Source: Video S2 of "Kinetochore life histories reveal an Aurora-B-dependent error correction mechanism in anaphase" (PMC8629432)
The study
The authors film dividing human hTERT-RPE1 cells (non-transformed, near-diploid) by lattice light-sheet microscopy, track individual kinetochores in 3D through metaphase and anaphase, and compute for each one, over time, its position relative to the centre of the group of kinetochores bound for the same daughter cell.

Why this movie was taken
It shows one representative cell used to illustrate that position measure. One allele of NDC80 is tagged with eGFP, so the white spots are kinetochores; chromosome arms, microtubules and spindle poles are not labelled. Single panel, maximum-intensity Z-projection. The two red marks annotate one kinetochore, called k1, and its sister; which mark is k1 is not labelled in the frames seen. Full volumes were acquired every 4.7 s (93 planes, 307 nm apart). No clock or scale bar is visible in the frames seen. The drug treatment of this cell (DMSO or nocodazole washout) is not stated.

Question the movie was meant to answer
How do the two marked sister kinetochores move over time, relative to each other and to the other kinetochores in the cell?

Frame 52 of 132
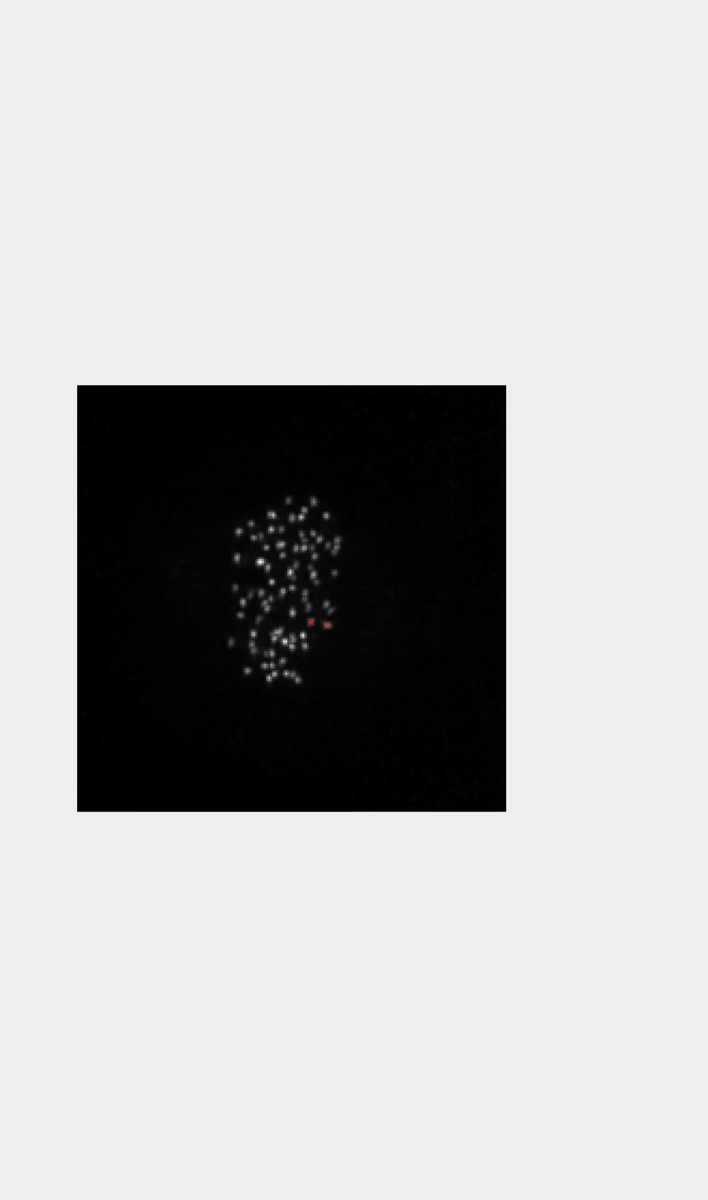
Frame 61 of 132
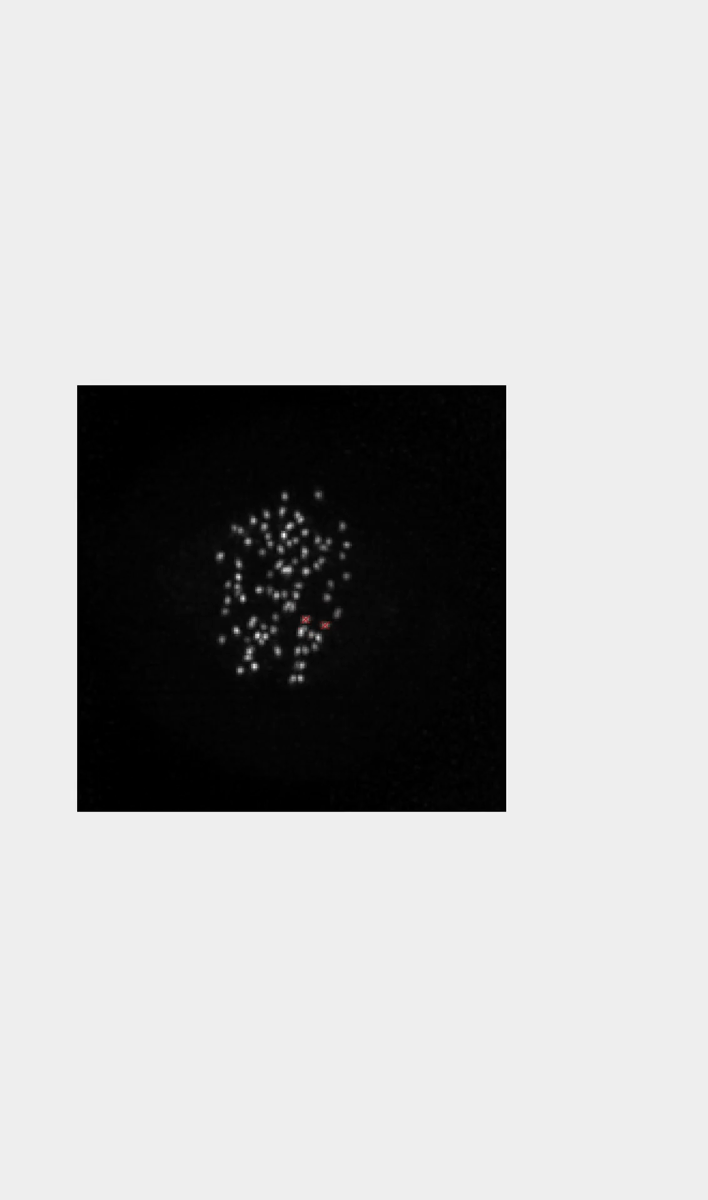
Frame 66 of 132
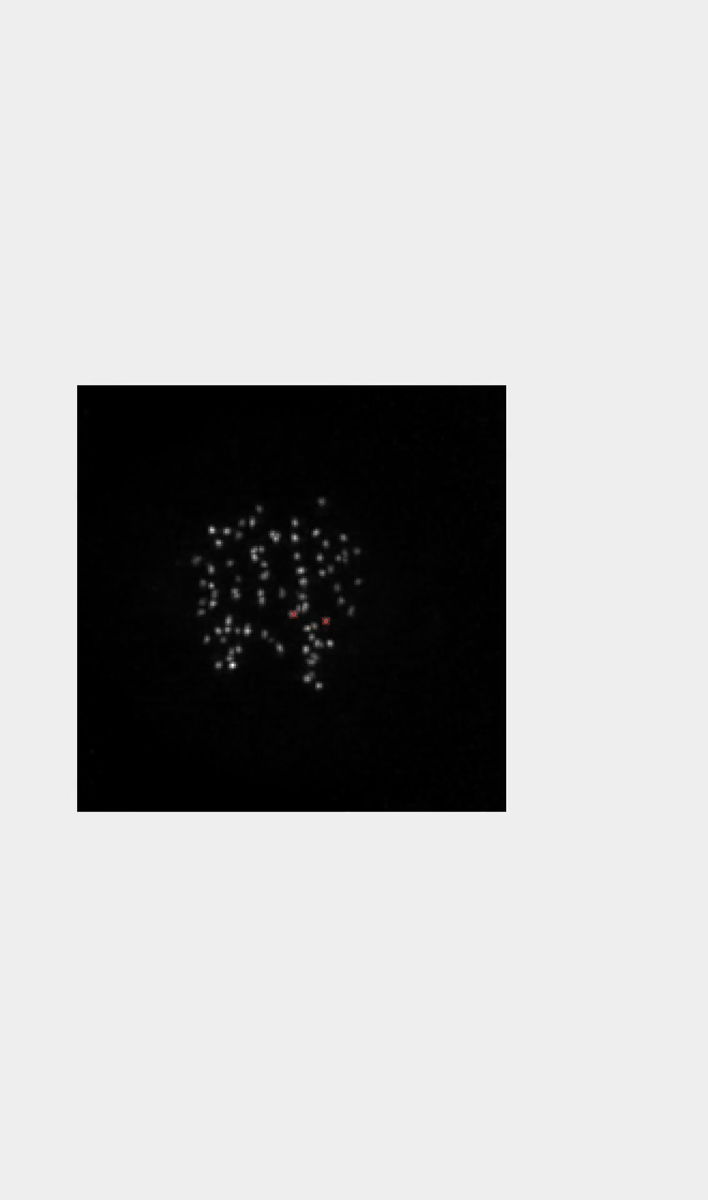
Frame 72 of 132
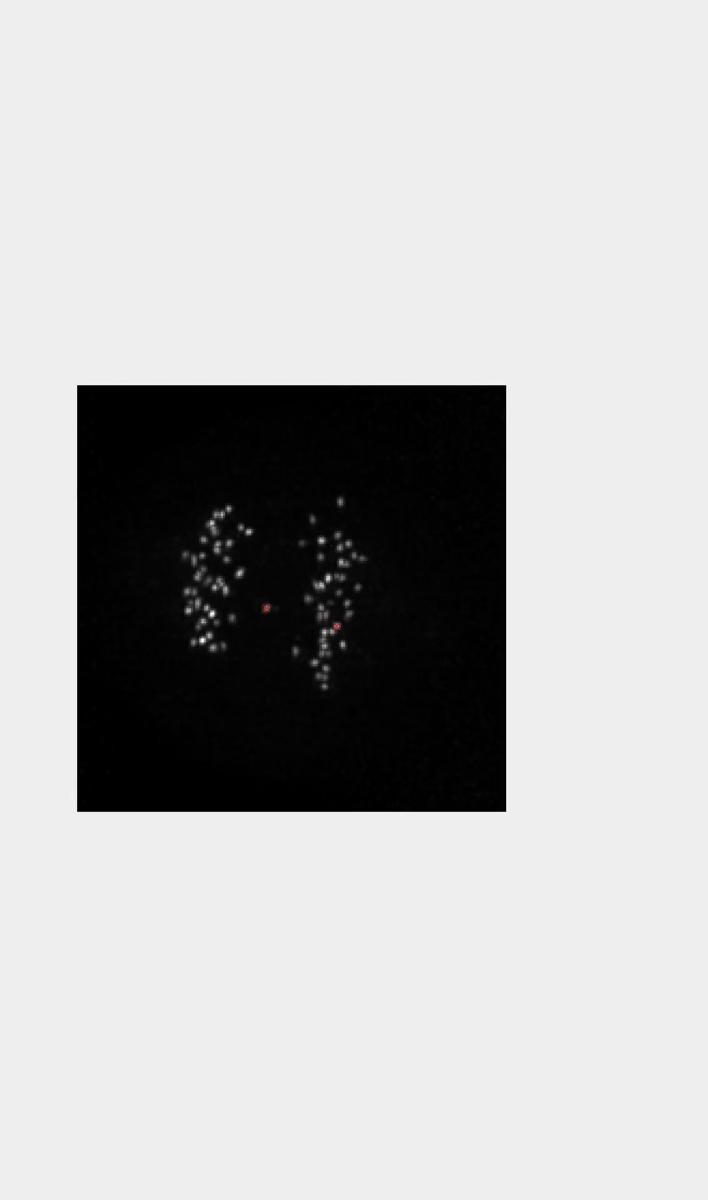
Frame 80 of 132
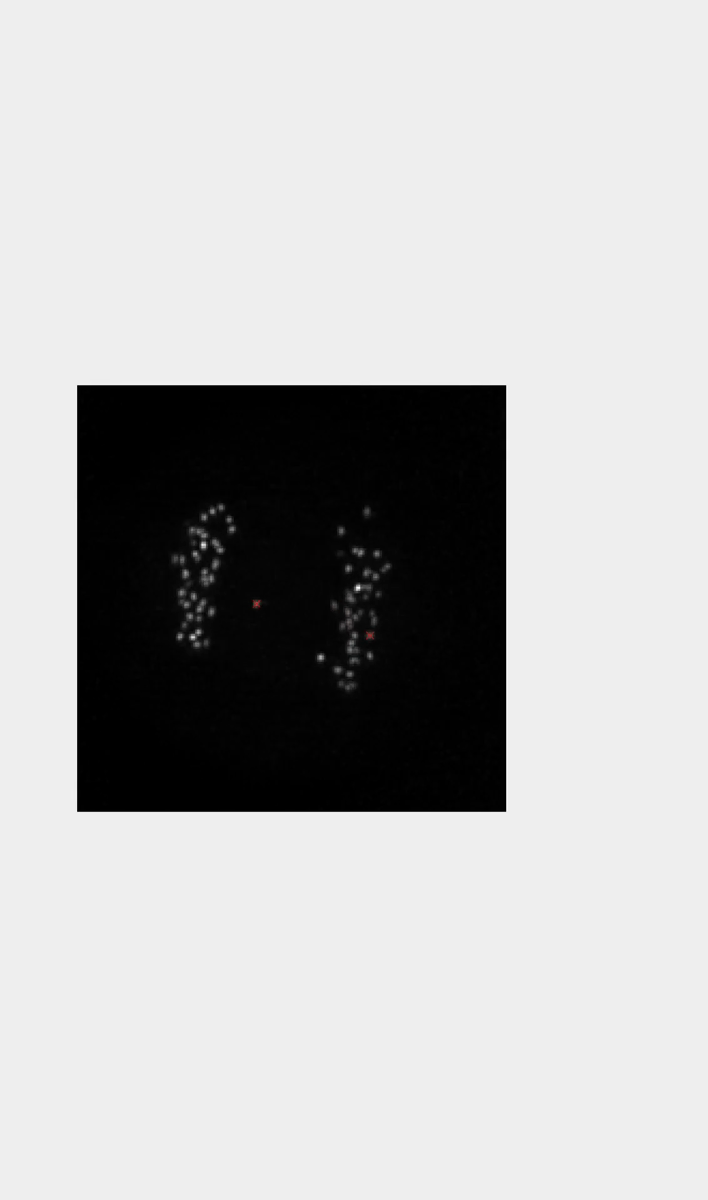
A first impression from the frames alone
Both marked sisters, not just the future lagger, stall at anaphase onset and then part abruptly. Seen: from about frame 57 to 66 the pair's spacing only roughly doubles while the daughter groups open much farther. The outer sister barely advances although the front of its own group moves on. From frame 66 to 72 the spacing roughly doubles again within about 30 s, and the outer sister then keeps up with its group. Established: merotely slows the kinetochore that carries it. Inference: a brake shared by both sisters points to late cohesin loss, DNA catenation or a brief mechanical link, perhaps combined with merotely of the inner sister. The lag would then have two phases with different causes: delayed release, then a one-sided drag.

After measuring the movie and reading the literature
Marked pair parts late; one copy truly lags
In one dividing human cell the marked chromosome pair began to separate about 20 seconds late and its outer copy started slowly, but in the paper's 3D plot that copy stays inside its group and only the inner one truly lags.

When a cell enters anaphase, sister kinetochores part and travel to opposite poles. The first reader saw one marked pair in which both sisters stalled and then parted abruptly, and inferred a brake shared by the two.

What cannot be settled comes first. Only kinetochores are labelled, so attachment, cohesin and DNA links are untested. Other sister pairs could not be linked in this projection, so this pair's delay was compared with the opening of the whole set and with published spreads, not with its neighbours.

The late parting is real, in one pair of one cell. Spacing was 17, 32 and 73 px at frames 57, 66 and 72, and its hinge falls 20 s after that of the bulk (fit interval 16-24 s). The fast phase runs at 6.0 px per frame against 5.0 for the bulk, so it is a late start at near-normal speed rather than a snap.

The stall of both sisters holds only in part. Between frames 57 and 66, k1 moved 0.5 px poleward, the outer sister 14.6 and the bulk 21.6. In projection the outer sister was the latest mover of its group, with 0 of 17 linked spots later. That goes against my first reading, in which it merely lost a head start: start position did not predict displacement (r = 0.21). Yet the paper's 3D plot of this very pair shows the outer sister moving from about -0.75 to -1.7 um between +12 and +57 s, in the middle of its group, with laziness never above about +0.25. Only k1 becomes lazy. The outer sister was therefore slow, losing about 0.8 SD, but neither halted nor left behind.

The delay is also the paper's population result: lazy kinetochores start 14 s late, ordinary onset spread is 16 s, and delay rises with laziness. In another cell onsets span about -40 to +40 s. In the two other movies with a marked pair, parting is late in 2 of 2 and both sisters lag in 2 of 2, but all three pairs were picked because they lag, and all are plotted by the authors.

The authors favour merotely, and for k1 that remains most likely, though inferred. It does not by itself explain the slow outer sister, so a shared restraint stays open at about 20%. The nearest paper is the source itself; what is left is an uncommented detail in one pair.

My verdict: a real delay of about 20 s, already plotted in the source; a full stall of both sisters is not confirmed, and its cause cannot be told from these data.

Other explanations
1) A restraint shared by both sisters (late cohesin loss, catenation, tether), alone or with merotely: about 20%. For: slow-then-fast spacing; outer sister latest of its group in projection (0 of 17 later); k1 moves with its sister until about +54 s. Against: outer sister mid-group and moving in 3D; release speed near bulk. Mechanism untested.
2) Normal onset asynchrony alone: about 15%. For: 20 s is about 1.2 times the published MAD, and in another cell (Fig 1F, about 30 pairs) onsets span about -40 to +40 s. Against: k1 stays lazy until about +200 s.
3) Projection and 2D linking error: about 5% for the whole finding, but it may exaggerate the outer sister's slowness. Against: late parting and k1's late start are in the 3D tracks too.

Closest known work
Nearest: PMC8629432 (source, opened). Same pair, same tracks, and late onset of lazy pairs measured across cells. What is left: only the uncommented slow start of the outer sister, in one pair.
PMC12935310 (opened, passages): RPE1 kinetochore tracking with pair-level anaphase onset; anaphase speed correlates with onset time (rho 0.247 in DMSO); no account of a tether in the passages read.
PMC8668953 (opened): highlight of the source; nothing on a shared delay.
PMC1820851 (opened, passages): Rad21 depletion in HeLa gives asynchronous separation; a perturbation, not a lazy pair.
PMC5957430 (opened, passages): fly meiosis, not close.
PMC2938479 (abstract only): residual cohesion delays complete separation in yeast anaphase; closest to the proposed mechanism.
PMC5966435 (abstract only): merotelic segregation and microtubule occupancy.

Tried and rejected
My earlier head-start explanation for the outer sister: withdrawn after a check. Left-group centre from backward links: 5 biased tracks, replaced by the all-spot centroid. First hinge fits: frame 45 had merged marks, so refitted from frame 46. Matching of other sister pairs: 3 candidates, none usable besides the marked one, so late onset was never tested against other pairs of this cell. Whole-window bulk hinge in mmc5 (f81.75, rms 11.7) is a poor fit; the early-window value (f89.5) was used.

